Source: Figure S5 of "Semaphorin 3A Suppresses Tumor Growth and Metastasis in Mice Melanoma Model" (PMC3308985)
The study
The authors ask what the secreted protein Semaphorin 3A (Sema 3A), first known as an axon guidance molecule, does in melanoma. They compare control B16F10 mouse melanoma cells with a stable B16F10 clone made to overexpress human Sema 3A (clone 2), in culture and in C57BL/6 mice.

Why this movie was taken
It is the control of a set of three wound assays. A confluent monolayer of control B16F10 cells, in culture and with no conditioned medium added, was wounded and filmed. The two companion movies show clone 2 cells, and control cells given conditioned medium from clone 2. Single panel, greyscale transmitted light on a Nikon time-lapse microscope, with no fluorescent marker. One image every 10 min for up to 18 h; the file has 162 frames, of which about 108 are distinct, so some images are repeated. No clock or scale bar is visible in the frames supplied, and the scale is not given.

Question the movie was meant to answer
How do control B16F10 cells move after the monolayer is wounded, and how does the wounded area change, if at all, over the recording?

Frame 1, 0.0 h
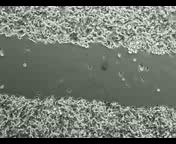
Two dense sheets of B16F10 melanoma cells face each other across a freshly cleared strip, the starting state of a test of how these cells move when neighbours are removed on one side. In migrating cells generally, a free edge lets Rac-driven actin assembly push out lamellipodia, integrins grip the substrate and matrix, and myosin II pulls the rear forward. Melanoma cells usually hold each other less tightly than epithelial cells, so they may advance as a loose front or as single cells. Secreted Sema 3A, acting through neuropilin-1 and plexin-A receptors, is known from other cells to collapse actin protrusions and weaken adhesion; these control cells, without the Sema 3A transgene or conditioned medium, set the baseline. Over 18 h, division could also help fill the gap, since B16F10 cells divide roughly once a day or faster.

For now the wound is open along its whole length. The cells are packed too tightly to outline individually, and those at the margins look compact and refractile, some rounded and heaped along the upper edge, probably from the wounding. No broad protrusions are resolved at either front. The few round, bright bodies in the gap are probably detached cells or debris; whether any are viable and attached cannot yet be judged.

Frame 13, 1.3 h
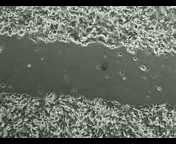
The melanoma cells are reorganising at the wound margin before either sheet makes measurable headway. Over about the first 0.7 h, the compact, beaded cells along the middle of the upper margin merge into a smoother, scalloped contour. A second ridge forms just behind it, with a flatter-looking strip between the two. Marginal cells are probably respreading and regripping the substrate after the scrape, while actomyosin tension draws the edge into shallow arcs; a slight curl or contraction of the sheet edge could look similar. The contour then holds to 1.3 h, though a knot of rounded cells remains farther along this margin.

The lower front stays ragged, with one small raised clump. Its slight shift toward the gap matches a drift of the whole view, so it is not evidence of migration, and the gap is nearly as wide as before. Several bodies in the gap move farther than this drift and so are probably loose; others keep their places, but none has visibly spread.

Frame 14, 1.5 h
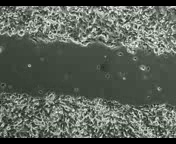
The melanoma cells have not measurably advanced in these roughly ten minutes: both margins keep their positions, and the wound is as wide as before. A pause this short says little about motility, because crawling cells may need longer to move a resolvable distance, particularly if those at the edge are still regaining their grip after the scrape.

Along the middle of the upper margin the cells keep their scalloped outline, but the bright rim is fainter. A thinning edge could do this, but the whole image also darkened and lost fine detail, so I would not read it as lamellipodia forming. The knot of rounded cells farther along persists, so those cells have not yet respread.

Several bodies in the gap, including the close pair, hold their places and may be attached cells. One near the upper front looks slightly broader, but spreading cannot be told from blur here.

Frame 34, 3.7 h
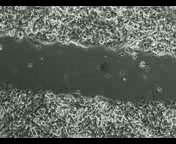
The melanoma cells have begun closing the wound from both sides. The lower front has crept forward along most of its length and the upper front by less, so the gap is roughly a tenth narrower. Several bodies in the middle of the gap keep their places, so this is not drift of the view. The advance is gradual, with no sudden jump, which suits crawling better than elastic recoil of the sheet.

Along the upper margin, cells have filled the recess near the middle, straightening the scallops, and the knot of rounded cells is less prominent, probably because some have respread. Along the lower margin, cells beside the raised clump have nearly drawn level with it. Both sheets stay dense and continuous as they move and shed no clear stream of single cells, so cells behind are probably following or spreading too.

The fronts have also reached a few bodies lying just ahead of them. Lamellipodia and divisions are not resolved, so the share due to proliferation remains unknown.

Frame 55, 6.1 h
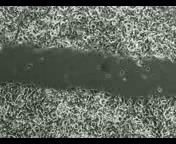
The melanoma cells are now closing the wound clearly faster, with the lower sheet contributing somewhat more than the upper. The gap has lost just under a fifth of its 3.7 h width in 2.4 h, against about a tenth over the first 3.7 h, and the fronts are still picking up speed toward 6.1 h. Several bodies in the gap stay fixed, so the fronts themselves have moved. A slow start followed by gradual acceleration suggests that edge cells first had to respread and rebuild traction.

Along the upper margin, the bright ridge fades and the rounded knot merges into the sheet, probably as heaped cells flatten and crawl outward. The lower front has also evened out, absorbing its raised clump. Both sheets still advance as continuous fronts, more cohesive than the loose advance I thought possible.

Just ahead of the upper front, one bright body lengthens and shifts slightly toward the sheet, touching it by 6.1 h, while its neighbour stays put. It is probably a live, attached cell. Divisions remain unresolved.

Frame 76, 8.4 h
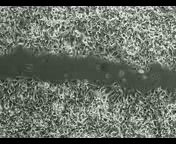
The melanoma cells are now in fast, sustained migration, with both sheets contributing about equally. The gap loses roughly another third of its 6.1 h width, leaving about half of the original wound. The smaller gap is not the whole reason: the fronts together cover about a tenth of the original wound width per hour, roughly half again as fast as their average over the previous interval. Texture inside the sheets also moves toward the gap, but its speed falls with distance from the edge and fades out within about half to three-quarters of the original wound width. The sheets therefore extend from the front rather than slide forward as a whole, so cells near the edge probably spread or thin, with some division perhaps adding cells; individual divisions remain unresolved.

The advance is uneven. One stretch of the upper front barely moves, leaving a notch while cells on both sides pass it. A narrow cleft in the sheet behind that stretch fades over the same period, so cells there may have been filling it, but this link is a guess.

The bright body touching the upper front now looks rounder and travels ahead with it, which weakens my earlier reading of a live, attached cell: the front may be pushing a loose one. Other bodies stay fixed until a front reaches them.

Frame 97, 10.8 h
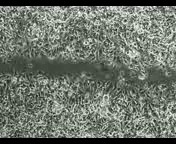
The melanoma cells keep migrating at about the same speed, and the gap loses roughly half its 8.4 h width, leaving about a quarter to a third of the original wound. Both sheets contribute. The notch in the upper front now fills: its cells line up as streaks pointing into the gap by 9.7 to 10.0 h, and the front then draws nearly level with its neighbours. Such alignment suggests elongated, polarised cells crawling toward free space; a contracting actin cable would more likely stretch cells along the edge. Similar streaks appear along parts of the lower front.

A bulge of the upper sheet, with bright bodies at its tip, has nearly reached the lower front. Bodies nearby make the gap look almost bridged, but firm contact is not resolved.

One rounded cell behind the upper front stays almost in place while the front moves on, so edge cells probably outpace those behind. It stays round for over two hours, longer than a typical mitosis, and is not good evidence of division.

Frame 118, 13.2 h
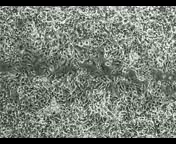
The two melanoma sheets now meet, turning the wound from a continuous strip into a broken line of small openings. The bulge of the upper sheet leads: cell texture fills the space between its tip and the lower front from about 11.9 to 12.4 h, so bridging there is now convincing. Elsewhere both fronts keep narrowing the gap, and by 13.2 h cells span most of its length. The final joining looks abrupt after 12.4 h, but compression may have hidden thin, flat cells until then.

Where the sheets meet, no bright ridge of heaped cells appears, so leading cells probably stop advancing or turn aside rather than climb over each other, as contact inhibition of locomotion would predict. Behind the lower front, however, the streaks still lean toward the gap, some obliquely, with no loss of overall alignment. Cells there are probably still drawn toward the remaining openings, or stretched across the wound by the advance. The seam remains lower in contrast than the sheets, probably because its cells are flatter or sparser. Two bright bodies still sit in one opening beyond the bulge.

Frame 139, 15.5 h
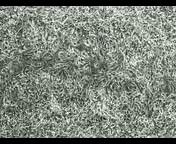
The melanoma cells have now closed almost the whole wound, and the two sheets form one nearly continuous layer. The openings fill one by one: cells take over much of the seam's far stretches by about 14.4 h, while the sharply bordered pocket beside the bulge shrinks from its sides and disappears between 14.7 and 15.5 h. A small low-contrast patch with a bright body persists near the middle.

Below the last openings, streaks fan toward free space until about 14.7 h. At 15.5 h some are curved, but on average those in the lower sheet behind the seam still point across the old wound. Only along one far stretch of the seam itself do streaks tend to run lengthwise. Most of the alignment has therefore outlasted the loss of the free edge, so either polarity fades slowly after contact or the cells remain stretched by the advance. Closure is probably still driven by crawling, though division could help restore density.

Contrast at the seam approaches that of the sheets, suggesting cells there are becoming denser or thicker. Individual junctions and divisions remain unresolved.

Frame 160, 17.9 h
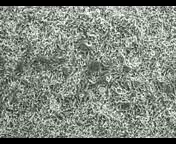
The melanoma cells have left the closing phase and now hold a nearly complete layer; with no long free edge left, no front advances. Movement has not stopped: convergence toward the seam has dropped to a small fraction of its peak, but texture along the seam still changes faster over half an hour than texture far behind it. Seam cells are thus probably still crawling past each other, spreading or changing shape. The old seam still shows as a patchy, low-contrast band, especially along one side, so its cells probably remain flatter or sparser, and density recovers more slowly than the gap closed.

Near the middle, the bright body is no longer distinguishable by 16.0 h. Its low-contrast patch still has some cell texture at about 16.4 h, then loses it and becomes a smooth, round spot by 17.6 h, about as dark and featureless as the open wound once was there. This late change suggests a small gap reopening as neighbouring cells pull apart, although one very flat cell could look the same and compression may smooth it. Closure is therefore nearly, not provably, complete.

Several rounded, bright-rimmed cells stand out below this spot by 17.6 to 17.9 h. They could be dividing, dying or lying on top of the layer, and no daughter pair is resolved.

Overall, control B16F10 cells start slowly, then advance steadily from both sides and nearly close the wound by about 15.5 h, probably mainly by crawling, though division's share remains unmeasured.

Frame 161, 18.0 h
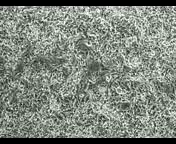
The melanoma cells show no further net closure in these last few minutes. The layer stays nearly continuous, and the low-contrast band along the old seam keeps its place and extent, so the cells there have not visibly thickened or crowded together. An interval this short cannot show whether they have stopped crawling: cells inside a closed layer may still shuffle past each other without a front to reveal it.

The round spot near the middle also persists at about the same size, though its border is softer. It is neither clearly filling nor widening, so a small reopened gap and a very flat cell both remain possible.

Below it, one rounded cell loses its crisp bright rim while a nearby one keeps its outline. The first cell may be starting to flatten, but one frame of softening could equally be compression. No daughter pair appears, so division's contribution to closure stays unresolved at the end of the recording.

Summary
Control B16F10 melanoma cells closed the wound mainly as two dense, continuous sheets, probably by crawling. In migrating cells generally, a free edge permits actin-driven protrusion, integrin grip and myosin-powered retraction; none of these was resolved here. From 0 to 1.5 h, the margins reorganised with almost no advance, probably as scraped cells respread and regained traction. By 3.7 h, the gap had narrowed by about a tenth; closure then accelerated and, from about 6 h, held at roughly a tenth of the original width per hour. About half the original wound remained at 8.4 h and about a quarter at 10.8 h, as streaks of cells pointed into the gap. Motion faded within about half to three-quarters of a wound width behind the edge, so the sheets extended from their fronts. A bulge of the upper sheet led the bridging between 11.9 and 13.2 h, and the remaining openings mostly filled by 15.5 h. The seam stayed patchy and kept rearranging to 18.0 h; one round spot, smooth only from about 17 h, is either a reopened gap or a very flat cell. No division was resolved.

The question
The movie clearly shows that the wound nearly closes: open at 0.0 h, slightly narrower at 3.7 h, half closed at 8.4 h and almost continuous at 15.5 h. Complete closure is unproven because of the round spot at 18.0 h. It only partly shows how the cells move. Control cells advance from both sides as cohesive fronts, slowly at first and then steadily, without streams of single cells. Individual paths, protrusions and division's contribution are unresolved, and no speed in micrometres can be given without a scale. This is one field, and alone it says nothing about Sema 3A's effect; in the two companion movies, also one field each, roughly half to two-thirds of the wound is still open at 18 h.

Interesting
1. Streaks in the lower sheet pointed across the wound from about 8.4 h and kept that alignment through 15.5 h, after the fronts had met, then weakened by 18 h. Polarity may fade slowly after contact, or cells may stay stretched; rapid reorientation by contact inhibition of locomotion is not evident there. Confidence: moderate for persistence, low for mechanism. Test: track sparsely labelled cells with an actin reporter through contact.

2. The sheets stayed cohesive, although melanoma cells often adhere weakly. N-cadherin or simple crowding might hold them together. Confidence: fairly high for cohesion, low for cause. Test: block N-cadherin and vary plating density.

3. The sheets extended from their edges while cells farther back hardly moved, and low-contrast patches persisted along the seam to 18.0 h. Cells near the edge may have stretched or thinned, with proliferation lagging behind. Confidence: moderate for graded motion, low for thinning, because contrast is not thickness; a dark smudge near mid-gap is an optical blemish, since it sits at the same place in the companion movies. Test: map nuclear density and EdU incorporation, and repeat with mitomycin C.

